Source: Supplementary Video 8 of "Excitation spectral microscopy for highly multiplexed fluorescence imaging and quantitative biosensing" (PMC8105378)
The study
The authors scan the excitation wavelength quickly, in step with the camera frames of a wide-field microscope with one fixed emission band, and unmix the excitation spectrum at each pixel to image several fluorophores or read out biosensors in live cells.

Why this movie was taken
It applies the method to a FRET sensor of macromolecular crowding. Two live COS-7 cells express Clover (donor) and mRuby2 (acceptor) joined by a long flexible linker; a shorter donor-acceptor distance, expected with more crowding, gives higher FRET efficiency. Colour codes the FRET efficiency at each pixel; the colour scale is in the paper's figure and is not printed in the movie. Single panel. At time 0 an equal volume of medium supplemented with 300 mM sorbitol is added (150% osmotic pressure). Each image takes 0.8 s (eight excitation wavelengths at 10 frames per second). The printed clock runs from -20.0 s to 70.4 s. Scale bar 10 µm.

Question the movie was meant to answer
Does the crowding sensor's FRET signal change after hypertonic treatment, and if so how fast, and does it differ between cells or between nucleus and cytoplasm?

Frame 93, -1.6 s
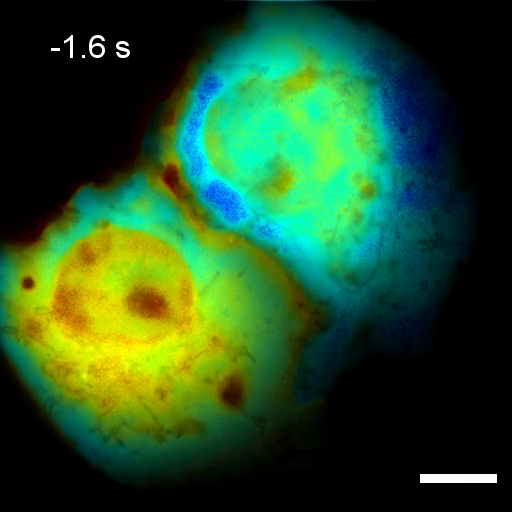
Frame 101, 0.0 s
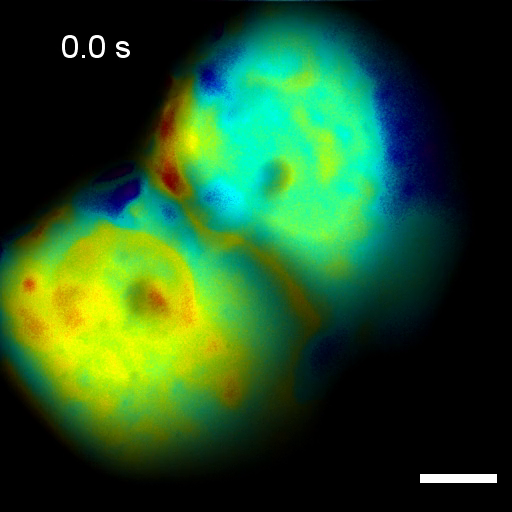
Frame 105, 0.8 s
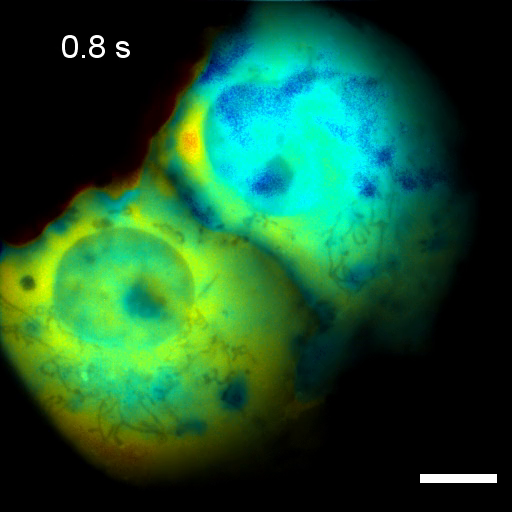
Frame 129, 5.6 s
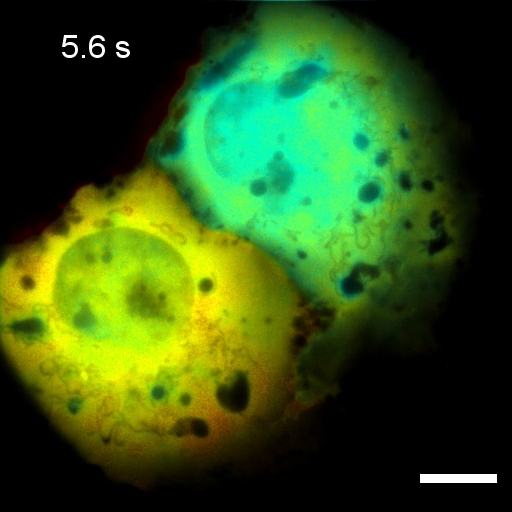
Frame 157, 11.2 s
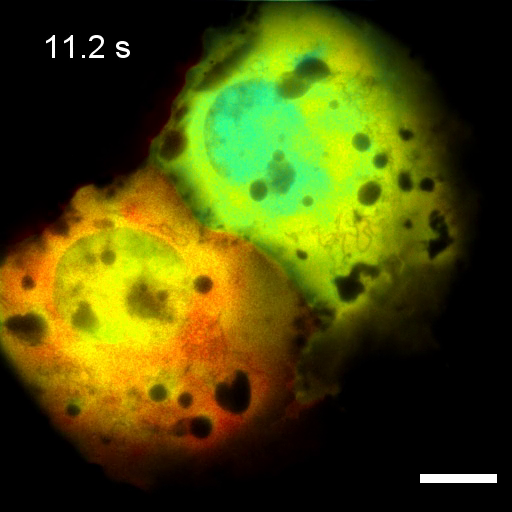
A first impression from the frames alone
Some pockets reach most of their size before FRET passes baseline, so pocket filling and the crowding readout are not simply in step. The frames show abnormal low-FRET spots at 0.8 s where distinct bodies stand at 3.2 s. The large notched body already looks close to its final outline by 3.2-5.6 s, when the lower cell's FRET has barely returned to baseline. The round body beside the lower nucleus instead keeps growing until about 18-20 s. This qualifies the summary's statement that the bodies grow while FRET rises. Water may collect first in spaces that already exist, with whole-cell crowding following, or the addition jolt may mask an early FRET rise. Pockets filled by mechanical displacement or suction during dispensing are another possibility.

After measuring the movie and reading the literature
One pocket of twelve clearly outruns crowding signal
After sugar is added to shrink two cells, sensor-free pockets mostly grow at about the same pace as the crowding signal; only one of twelve, which was already partly there, is ahead by every comparison, and the early blue "low-crowding" spots look like a scanning artefact.

The reader reported that some sensor-free pockets reach most of their size before FRET passes baseline, so pocket filling and crowding are not simply in step. For the movie as a whole the evidence is mostly against this; for one pocket it partly holds.

A lead that survives every darkness threshold appears in 5 of 12 pockets against the paper's FRET boxes, 3 of 12 against FRET around each pocket, and 1 of 12 when FRET is re-zeroed at its dip after addition. Three of 12 lag local FRET by more than one image, seven lead, and the median lead is 0.9 s, about one image.

The one constant leader is the notched pocket in the lower cell. Half of its new area is present at 3.2-3.6 s, while FRET is halfway at 5.9-7.9 s depending on the reference. But it was already there: a dark patch about a third of final area precedes sorbitol. When FRET passes baseline at about 2 s, total area is about half and new filling only about 30%. The round pocket by the nucleus does keep growing to about 18 s, as reported.

The suggestion that existing spaces fill first was tested across all twelve pockets and found no support (rho 0.07, p=0.83). With a single leader, site, thickness and measurement nonlinearity cannot be separated from pre-existence.

The low-FRET spots at 0.8 s are probably a scanning artefact. Excitations are listed from 565 to 460 nm and applied in turn. A pixel darkening within 0.8 s would lose donor-excited signal last and read falsely low. Across nine pockets false hue follows darkening (r=-0.71, weaker at 3-6 s). A model gives the right sign, though 1.5-2 times too large. The plotted dip at medium change may be partly the same, but the nuclear dip at 1.6 s is unexplained.

Suction is unlikely, since water addition in Video 9 jolts the view without new pockets; it is not an isotonic control.

The best account is osmotic: water leaves the cytosol and collects in pockets, perhaps vacuole-like dilations as in PMC4490354. Growth and timing are seen. Water content, position under the cell and mechanism are untested. Fig. 4e shows the pockets and I found no comment on them. Needed: isotonic addition, dextran or membrane label, z-stacks, reversed wavelength order, more cells. What is left is modest: side-by-side timing in one movie of two cells, and a caution about reading FRET colour where brightness changes quickly.

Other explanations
1. Addition jolt hides an early FRET rise (0.45 as a contributor). For: FRET dips below baseline at 0.8 s (cell-1 box -0.15; nucleus -0.92), also plotted in Fig. 4g; re-zeroing at the dip cuts consistent leads from 3 of 12 to 1 of 12. Nuclear brightness falls from 1.07 to 1.01 at 0-0.8 s, which scan order would turn into low FRET. Against: the nucleus is still -0.39 at 1.6 s with steady brightness, so not the whole dip; body 31 still leads after re-zeroing by 2.3 s.
2. Measurement nonlinearity (0.4 as a contributor): projected area saturates once a pocket spans a thin region (31: minimum 0.45 to 0.08 by 5.6 s), and FRET need not be linear in volume. For: seven of 12 bodies lead the cell box or not according to threshold. Against: 31 leads at all thresholds; yet this cannot be excluded even for 31.
3. Mechanical displacement or suction (0.05). Against: Video 9 has an equally visible jolt and no pockets; smooth growth for 15-20 s. Caveat: different cells, 4 s sampling, and swelling may itself oppose pockets.
4. Swelling endosomes or macropinosomes (0.2) or sensor-excluding condensates (0.05): no marker, not excluded.
5. Refocus as the cause of growth (0.05): mitochondria are sharp by 1.6 s while bodies keep enlarging.
6. Chance that one of 12 differs (about 0.3): with one leader, its cause cannot be separated from site or cell thickness.

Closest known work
Nearest opened: PMC4490354 (Kosmalska 2015, passages). VLDs form when medium osmolarity is raised, by passive confinement of expelled water between cell and substrate, across cell types. Same: pockets in adherent cells after osmolarity rises. Differs: hypo-to-iso step, membrane marker, no crowding readout. Left as new: only the side-by-side timing of pockets and FRET at 0.8 s, in one movie.
PMC11581439 (opened, passages): EGFP-excluded cytoplasmic volumes in hypertonic stress with a crowding readout, attributed to condensates; no filling over seconds in the passages read.
PMC9944300 (opened, one introduction passage; abstract opening): inverse-bleb model, big vacuoles win over small; pressure-driven endothelium.
PMC4149489 (not opened, abstract opening only): swollen vacuoles in melanoma cells under hyperosmotic stress.

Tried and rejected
My first draft said only 31 and 22 lead at all thresholds. Wrong: against the cell box it is 5 of 12, and 22 does not lead FRET around it at all thresholds (area half 3.8-5.1 s versus 4.7 s).
My idea that pre-existing space explains the lead: not supported across bodies. Cell brightness, a rough stand-in for thickness, does not predict the lead either (rho 0.21, p=0.51; partly saturated).
Integrated deficit as a blur-proof volume: not blur-proof (31 falls to -0.5 at 0 s), and half-times shift with background method (35: 8.0 in a check, 8.9; 31: 4.0 and 3.7).
Hue-to-FRET line fits Fig. 4g only roughly, so timing uses normalised hue.
First pooled artefact fit failed on an empty core and was rerun. Local hue regression has the artefact sign at -1.6 and -0.8 s but reverses across the refocus at 0 s (forward r=+0.71), so jolted images are not interpreted.
Upper cell rings are 16-46% near saturation except body 22.

